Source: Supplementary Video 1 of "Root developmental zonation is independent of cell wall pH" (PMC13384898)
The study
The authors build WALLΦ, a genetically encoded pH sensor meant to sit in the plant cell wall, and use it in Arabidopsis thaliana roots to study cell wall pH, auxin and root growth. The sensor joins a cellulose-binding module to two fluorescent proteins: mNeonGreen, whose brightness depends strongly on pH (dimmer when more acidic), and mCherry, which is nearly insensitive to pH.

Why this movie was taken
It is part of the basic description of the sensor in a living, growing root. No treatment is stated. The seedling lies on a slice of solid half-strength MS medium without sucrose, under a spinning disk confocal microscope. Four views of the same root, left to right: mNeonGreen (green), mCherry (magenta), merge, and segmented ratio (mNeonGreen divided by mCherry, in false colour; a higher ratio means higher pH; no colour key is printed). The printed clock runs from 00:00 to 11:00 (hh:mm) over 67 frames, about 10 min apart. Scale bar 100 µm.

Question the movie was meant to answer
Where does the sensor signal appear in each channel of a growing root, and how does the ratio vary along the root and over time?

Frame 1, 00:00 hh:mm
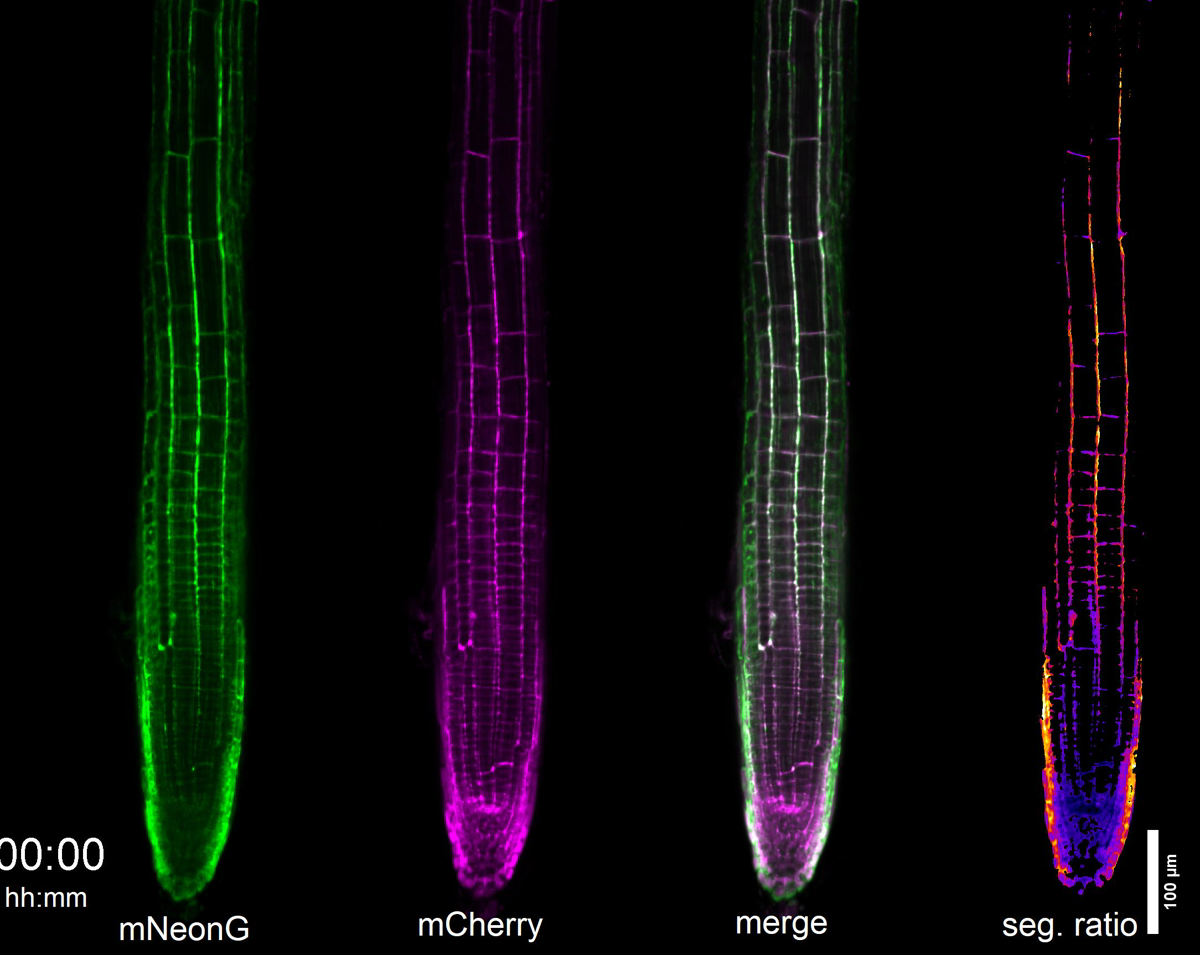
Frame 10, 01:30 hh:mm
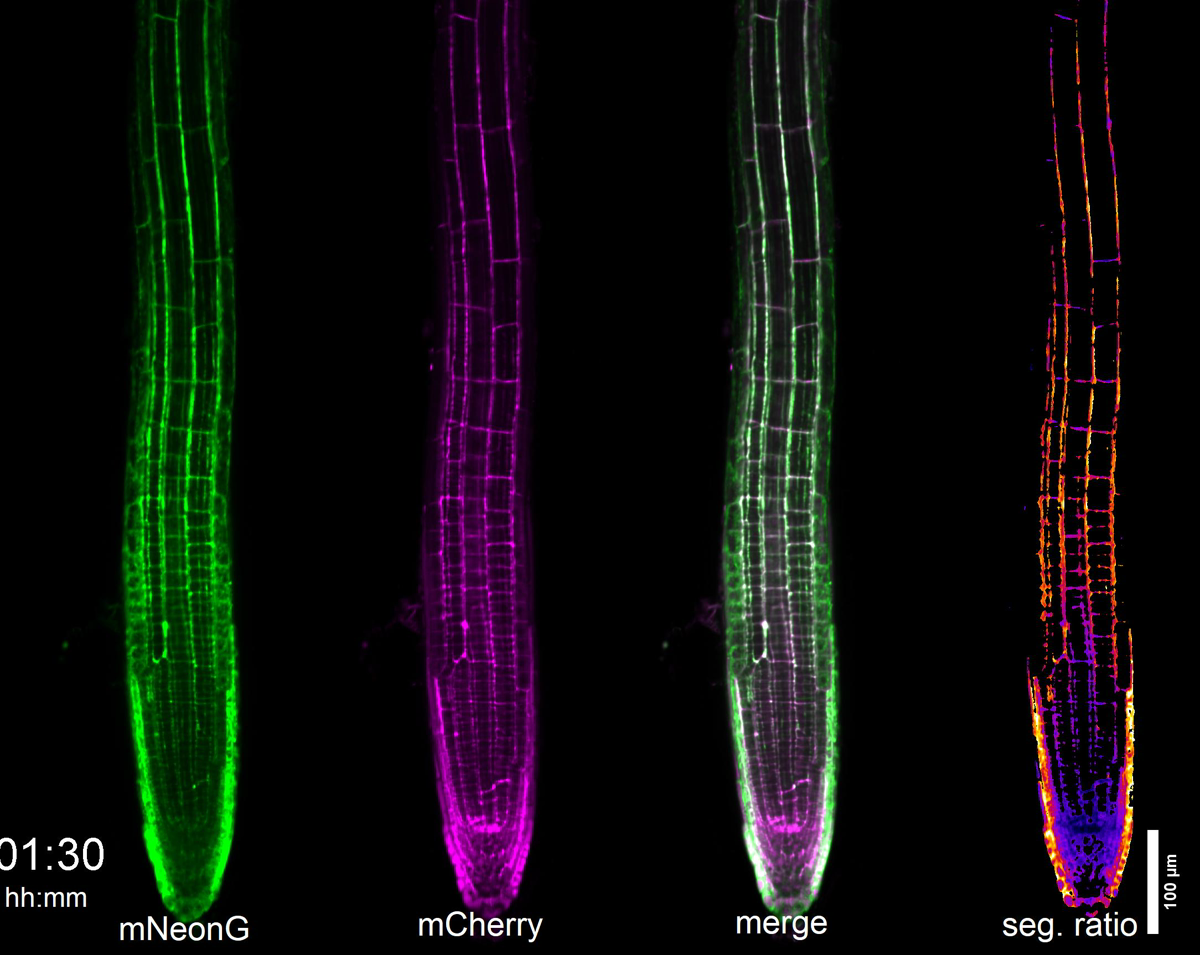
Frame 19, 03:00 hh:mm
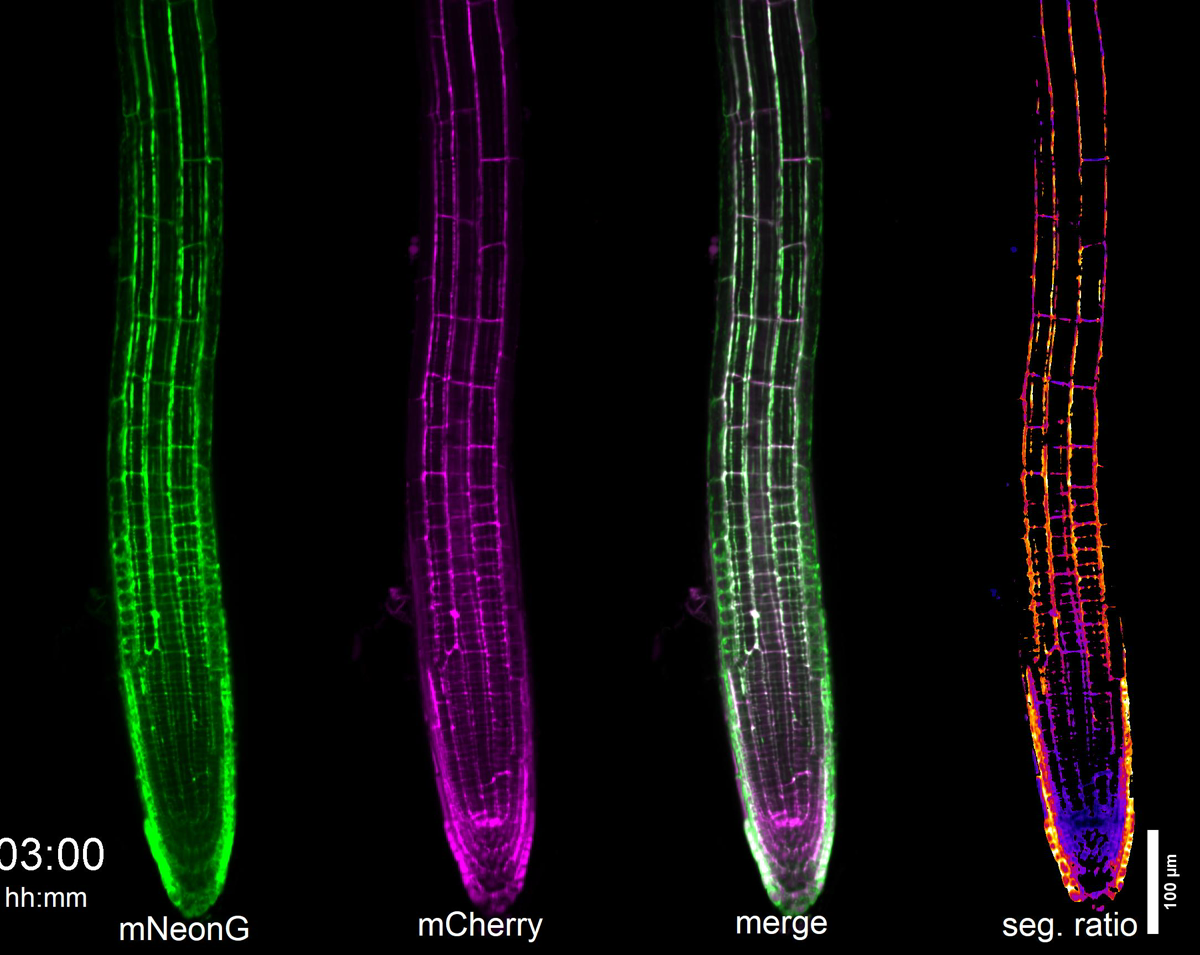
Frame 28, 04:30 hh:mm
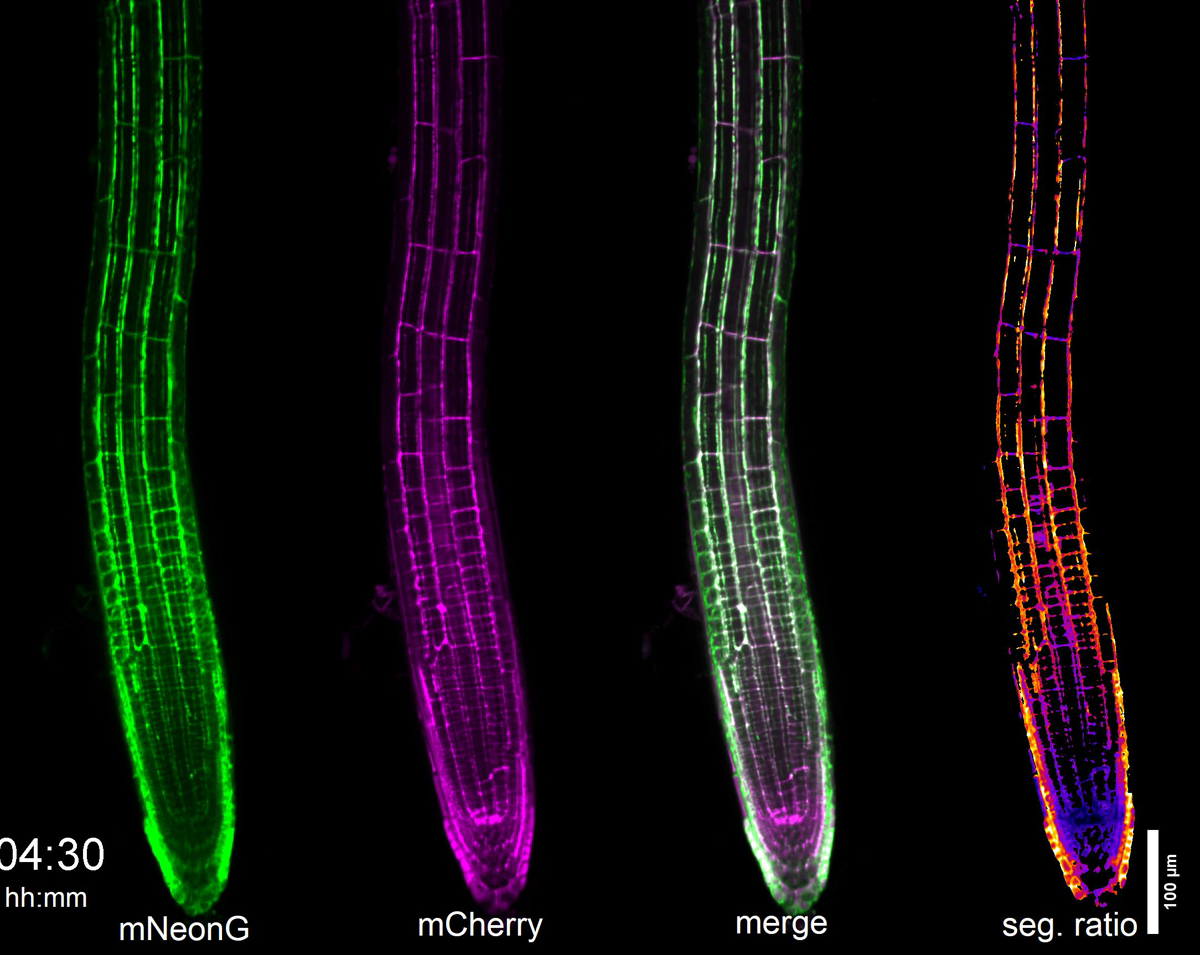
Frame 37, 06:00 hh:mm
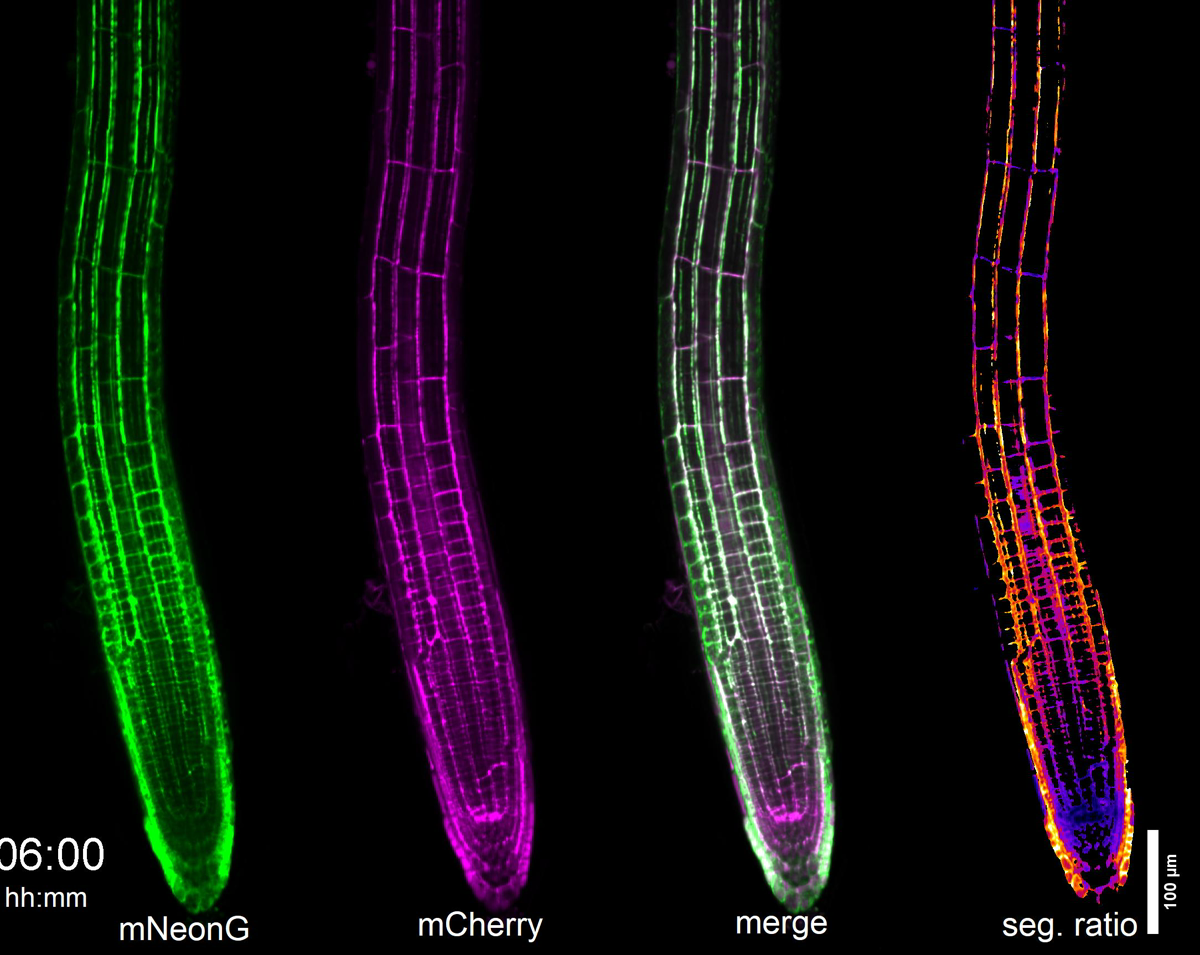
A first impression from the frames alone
One cell carries two ratio histories: cross walls fall strongly with age while side walls stay higher. Seen: cross walls that read mid to high when cells leave the meristem read low once carried shootward, repeatedly and in several files, while adjoining side walls fall less. Inference: this could be polar proton transport or local acidity, but a cross wall barely gains area, so it may keep old sensor in which mCherry outlasts mNeonGreen. The repeated fall along each wall's path suggests a clock of wall age, or of distance from the meristem. These can be separated here because growth slows: late in the movie, walls reach a given position at an older age.

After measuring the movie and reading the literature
Cross walls lose green sensor signal during elongation
In one growing root, all 20 cross walls followed into late elongation lost sensor ratio, more than their side walls, mainly by losing green relative to red; whether this reflects local acidity or an ageing sensor is untested, though a published image at pH 8 still shows such walls reading low.

The cause could not be tested here: that needs cross and side walls of elongating cells measured under a pH clamp, or a sensor with a pH-insensitive green partner. What follows is one root.

A growing root carries each cross wall out of the meristem and through the elongation zone, so a wall can be followed as it ages. I tracked 39 well-contrasted cross walls in three files. All 20 that reached late elongation lost ratio, to half the starting value, while adjoining side walls fell to 0.82; the cross wall fell more in 20/20. Of ten walls that stayed near the meristem, one fell. The observation is real.

Relative to side walls, green in the 20 elongating cross walls dropped from 0.60 to 0.42 (19/20), while mCherry hardly moved (0.89 to 0.86). Acid would do this; so would loss of working mNeonGreen from old sensor.

Growth slows, which should separate a clock from a position. At 550 px late walls read 0.53 against 0.81 early (5 and 6 walls), with little change in side walls. Age predicted the ratio somewhat better than distance (error 0.141 against 0.168), but in only 19/33 walls, and not securely for the cross/side ratio (15/33). Distance plus clock time did as well under one assumption, exits seen directly did not separate the two, and at 450-500 px the later walls had more mCherry rather than less green. A wall-age clock is therefore suggested, not established. Bleaching is unlikely to be the main cause, as the contrast exists in the first usable frames.

The paper already reports the static contrast as a pH difference. It raises fresh secretion as a bias and dismisses it because the contrast is said to be lacking in aux1; its plot shows it reduced, not absent. Its single pH 8 calibration image keeps about five cross walls mostly blue to purple beside orange side walls. If the buffer reached them, acidity cannot explain that. But one side wall there is partly blue too, the root looks mature, and buffer entry is unproven. Blots show abundant cleaved sensor. On the other side, cross walls respond to pH 7 medium, and PM-ApoAcidin4 shows a similar pattern.

Seen: the fall in tracked walls, mostly in green relative to side walls, and the residual contrast in the pH 8 image. Untested: slower sensor renewal, and how much is real acidity. I put sensor age as a substantial contributor at about 0.5. Tandem proteins as timers are known; the history of individual walls is what remains new.

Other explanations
1. Real local acidity growing as cells mature (paper's reading): about 0.3 as the main cause. For: aux1 and pH 7 response, PM-ApoAcidin4; acidity would also dim green only. Against: contrast persists in the pH 8 image, unless buffer fails to enter.
2. Intracellular green inside the side-wall mask: about 0.3 as a contributor. For: the authors name this contamination; it could also explain part of the pH 8 contrast. Against: absolute green falls in tracked cross walls themselves (median 0.70).
3. Photobleaching: about 0.1, minor. For: later walls read lower; the authors cite bleaching and z shifts for ratio drift in Fig. 3e. Against: contrast in the first usable frames, 9/10 walls near the meristem do not fall.
4. Focus or transparency drift: below 0.1 as main cause of the contrast, but a real confound of absolute intensities and of the early/late comparison. Both channels brighten and the stele appears late.
5. Distance from tip, alone or with a clock-time drift: not excluded (correlation with age 0.89-0.94; equal error under one age assumption).
6. Energy transfer to maturing mCherry: inference, untested.

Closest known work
PMC13384898 (source, opened) is nearest: same static contrast and the same sensor-age worry, dismissed there. Left as new: the time course of tracked cross walls, the split showing mainly green changes relative to side walls, and the reading of the pH 8 image against the pH-only account.
PMC6548237 (opened): green-mCherry tandem fusions report protein age in Arabidopsis; same principle, intracellular proteins, no walls.
PMC13580541 (opened at search passages): plant tandem timers; did not test apoplast, notes acidity reduces fluorescence.
PMC10414970 (opened at search passages): root surface pH by dye; no hit for transverse walls.

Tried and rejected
Flank-background subtraction was unstable in crowded meristem walls (negative or extreme values), so decoded and unsubtracted ratios were used. Per-hour decline against speed gave no significant trend in any bin. Directly seen exits (8-15 walls) did not separate age from distance. Age does not beat distance for side walls (17/33) or for relative mCherry (0.251 vs 0.247). Under the slower back-calculated speed, distance plus clock matched age. Two scripts failed.

